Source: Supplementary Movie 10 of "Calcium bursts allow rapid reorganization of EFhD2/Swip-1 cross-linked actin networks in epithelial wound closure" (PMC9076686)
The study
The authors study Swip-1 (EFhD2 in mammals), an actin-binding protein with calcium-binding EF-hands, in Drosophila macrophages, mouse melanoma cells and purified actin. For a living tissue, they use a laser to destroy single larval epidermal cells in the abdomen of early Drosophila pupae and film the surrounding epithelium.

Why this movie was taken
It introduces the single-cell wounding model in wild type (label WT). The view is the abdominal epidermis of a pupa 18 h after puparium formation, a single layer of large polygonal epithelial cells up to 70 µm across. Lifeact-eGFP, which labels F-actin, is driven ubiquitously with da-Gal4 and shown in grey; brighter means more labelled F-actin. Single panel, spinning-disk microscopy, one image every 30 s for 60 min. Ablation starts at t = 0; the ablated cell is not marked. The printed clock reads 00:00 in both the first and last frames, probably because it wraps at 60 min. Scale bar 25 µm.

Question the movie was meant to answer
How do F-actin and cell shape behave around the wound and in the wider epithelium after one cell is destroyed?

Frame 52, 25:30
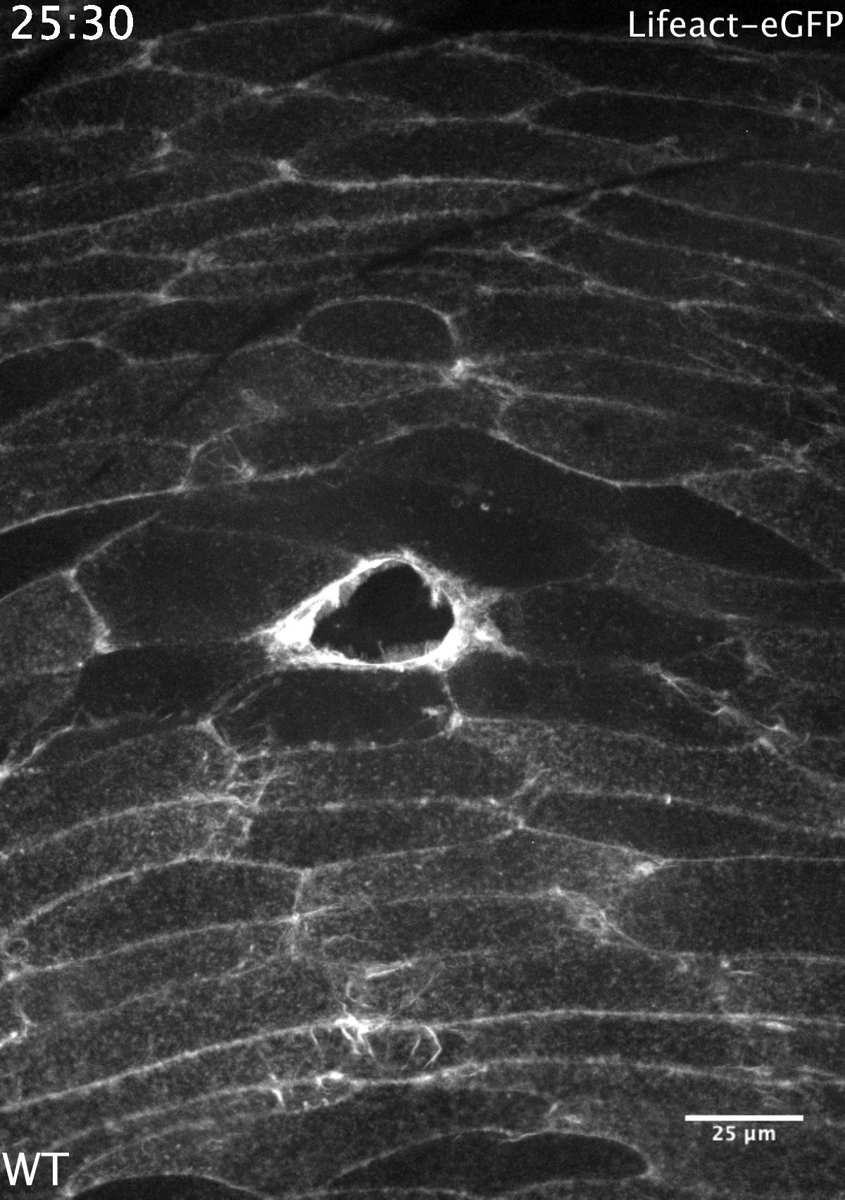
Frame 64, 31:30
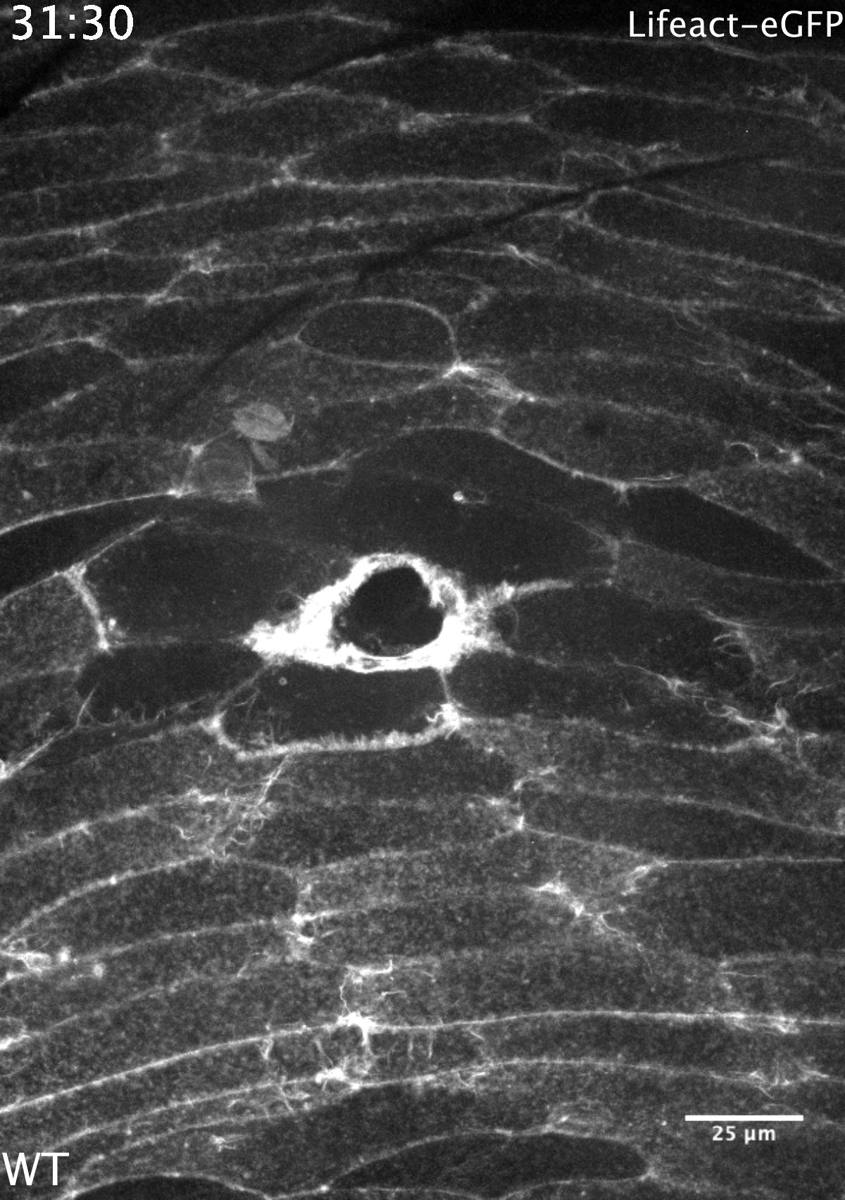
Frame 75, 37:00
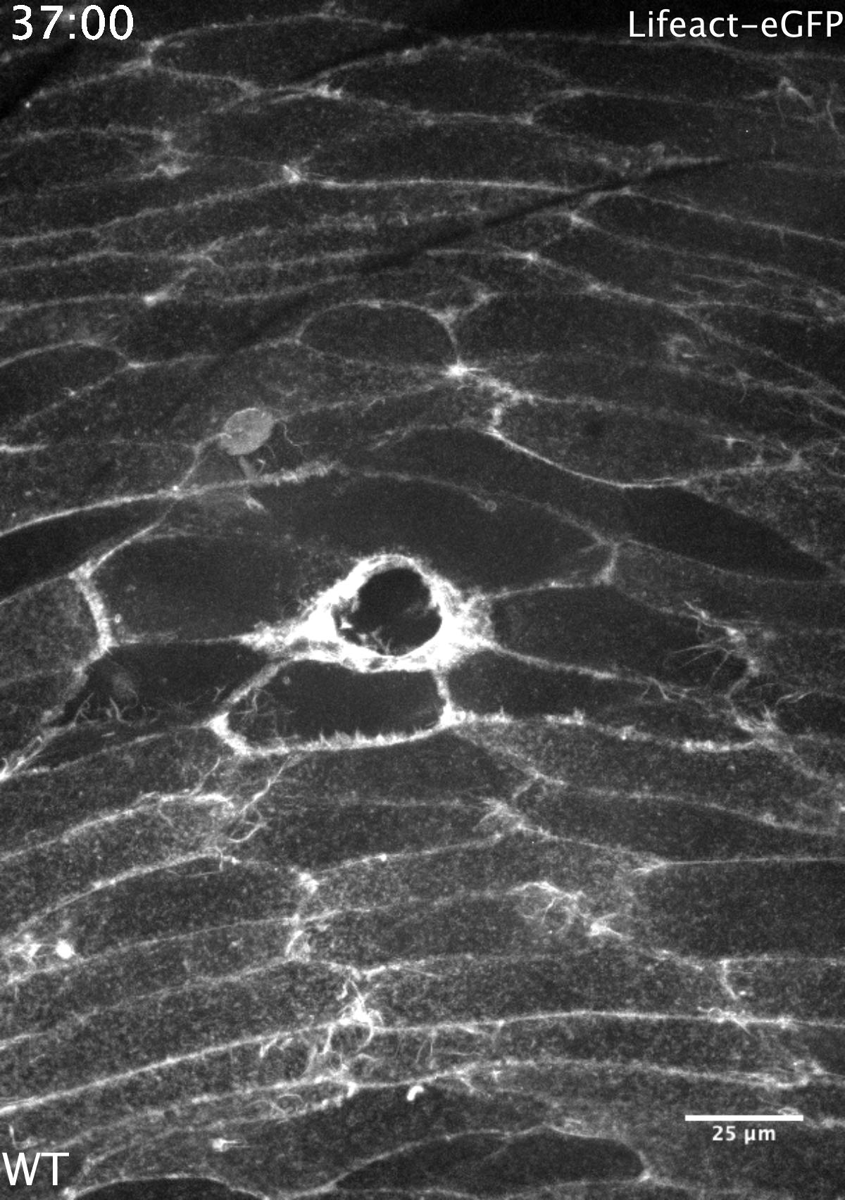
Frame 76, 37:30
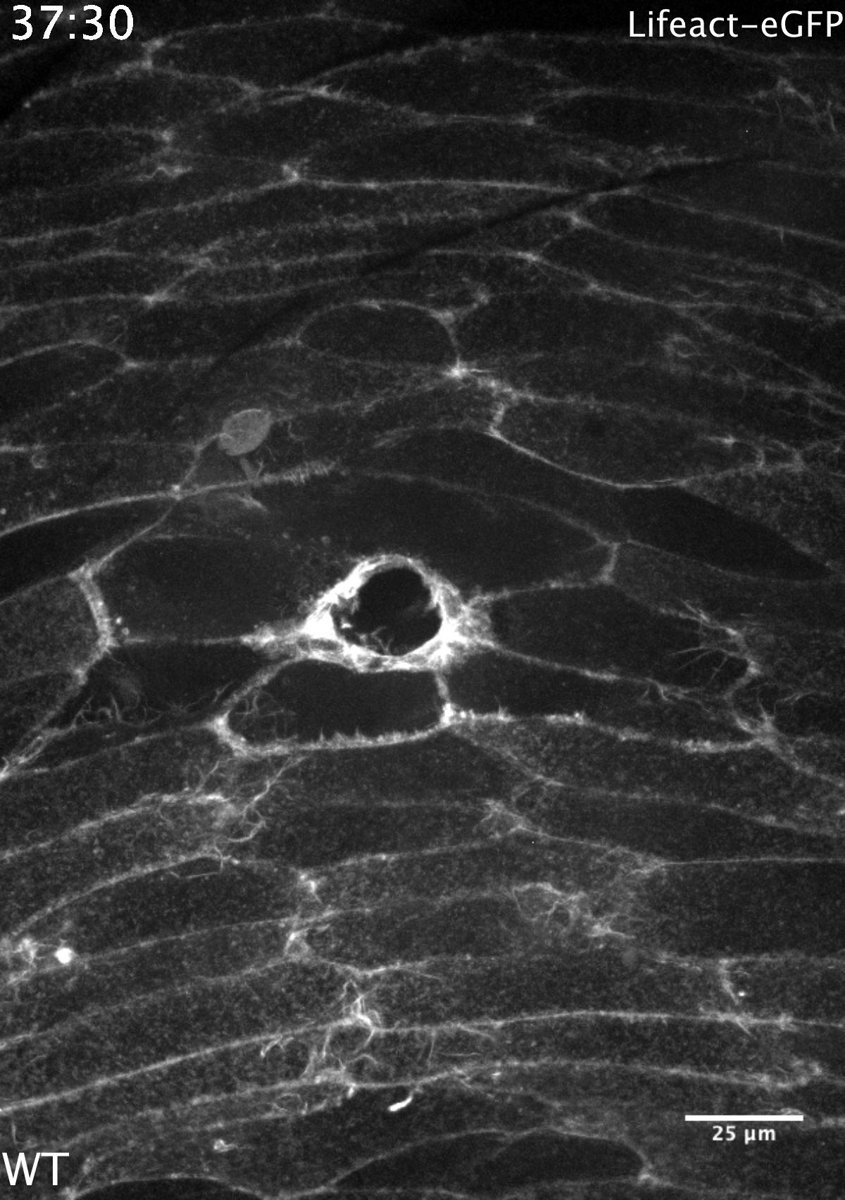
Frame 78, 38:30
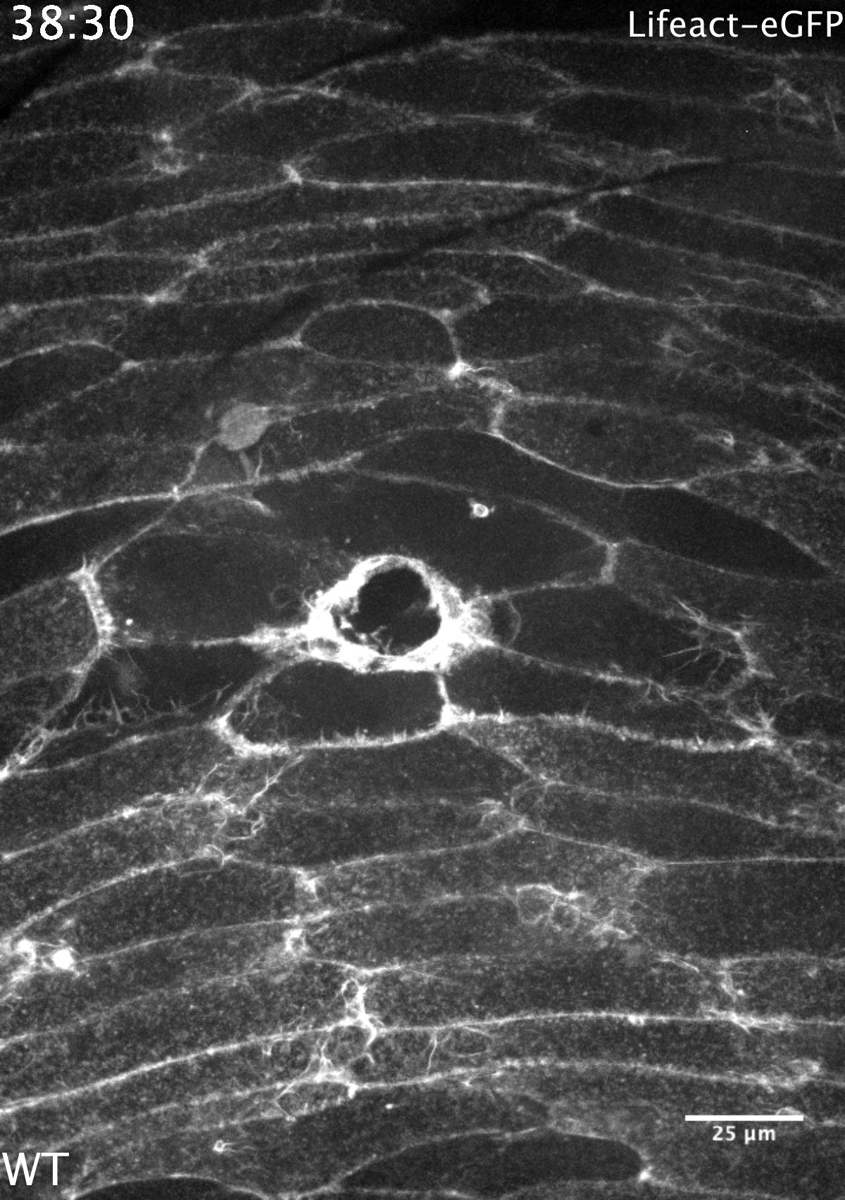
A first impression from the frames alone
The partly damaged upper neighbour repeatedly makes isolated internal F-actin rings. The frames show rings or compact bodies about 3-4 µm wide in this dim cell near 21:30-25:30, 28:00-29:00, 32:30, 38:00-39:00 and 47:30-48:00, each lasting about one to a few minutes. They appear earlier than those beside the left rim and lie clear of any edge, so they are hard to explain as edge ruffles. This cell also seemed to lose part of its contents at the wound. I infer a slow endocytic or vacuolar phase after membrane repair, possibly with the same organelle being coated more than once.

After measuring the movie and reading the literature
Actin rings recur at one cell spot
In one film of a fly pupa, after one skin cell was killed by laser, a single bordering cell repeatedly built and dismantled small actin rings at nearly the same spot for about 40 minutes; what the rings surround, and whether the wound causes them, is untested.

First, what is missing. No membrane or cargo label, depth section or unwounded film is available, so the nature of the rings, the cell layer they lie in and their dependence on the wound cannot be tested here. The flashing site is one cell in one film; neither of two other wound films opened shows it.

What is seen is clear. When one larval epidermal cell is destroyed, its neighbours crawl and contract around the hole. Inside the neighbour above the wound, small actin rings and compact bodies, mostly 2-4 µm and at most about 6 µm, appear and vanish from 18 min to the end of the hour, within a patch about 8 x 4 µm. A local trace has up to 20 peaks, median spacing 2 min and irregular; some late peaks may belong to the adjoining border. Six of nine comparison boxes were silent, three were not, and a whole-field shape detector did not single out this site. Drift and duplicated frames do not explain the rings.

Two parts of the description change. The site is away from the wound rim but not from every edge: the far border is about 4 µm away early and touching later, with stalks towards it. The upper neighbour is also not alone: coated vesicles recur in the left neighbour from about 37 min, with one ring in the right and small bodies in the lower one.

The slow repair-phase idea remains open. By frame 12 the right part of the upper cell and the left cell had dimmed by about a fifth while distant tissue, the lower and the right cells had not. Those two dimmer cells are the ones with repeated rings, which fits damage, but two against two cells is no test. Re-coating of one organelle is not favoured: rings coexist, positions jump, and averaged quiet frames show no dark vacuole.

I slightly favour actin on large endocytic compartments; border ruffles are the main rival, then a hidden haemocyte. A Swip-1-eGFP film shows a rosette in a neighbour from about 15 min, but it persists instead of flashing. The mutant film was only sampled.

The paper does not mention the rings in the text passages, wound figures (4 and 5) and supplements read. Repeated actin flashes on phagosomes are known in cultured, infected cells. What remains new is the setting: one recurrent site in one wound-bordering cell of a living epithelium.

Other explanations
1. Circular or cup-shaped ruffles of the upper border, from this cell or the one above: about 30%. For: late events abut the border, stalks at 65/69/73, the paper reports delayed lamellipodia at intact contacts, no dark vacuole in off frames. Against: early rings are closed circles about 4 µm away. 
2. Haemocyte or fragment below or above: about 12%. For: haemocyte-like bodies are in the field. Against: those are broad, grey and mobile; this site stays put and goes dark. No depth data. 
3. Immobile debris, sensory structure or blebbing: about 7%. Against: nothing visible at the site before wounding. 
4. Imaging artefact: about 1%; field-wide brightness steps and drift do not produce local rings.

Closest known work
Nearest opened: PMC2920849 (passages): repeated transient F-actin cages ('flashes') on Cryptococcus phagosomes in macrophages, WASP-Arp2/3-dependent, also seen with Lifeact, median three over an 18 h experiment. It reports that Yam & Theriot 2004 saw repeated cycles on Listeria phagosomes in epithelial cells and Liebl & Griffiths 2009 on bead phagosomes (neither opened). Same: repeated brief actin shells. Differs: cultured cells with known cargo; here cargo is unknown, flashes far more frequent, tissue living and sterile-wounded. PMC3314956 (opened): larval epidermal cell lamellipodia; no match for phagocyt-, vesicle, engulf, actin ring, ruffl-. Abstract only: PMC8590015 (actin at new macropinosomes), PMC11672324 (clathrin endocytosis late in membrane repair, near the wound), PMC10918254 (wounding and cortical actin excitability in Xenopus), PMC13597085 (wound-induced syncytia in pupae). Left as new: only the setting, one fixed recurrent site in one wound-bordering epidermal cell.

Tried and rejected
Periodic oscillation: no preferred period. A persistent dark vacuole: not seen. Whole-field detector as a test of specificity: failed, junction puncta dominate. Left-edge bodies near y 950: become large, persistent and haemocyte-like, not counted. Origin from early puncta (frames 15-30): two lay within about 3 µm of the site but vanish before frame 36, so not established. My earlier draft said dimming of the upper cell matched field-wide dimming; that used frame 8 only and is withdrawn, see best_explanation. 'Earlier than the left rim rings' rests on the full-frame stills before frame 74; the left rim was cropped only from frame 74 on. Small round bodies also appear in the lower neighbour at frames 74 and 86, not followed.

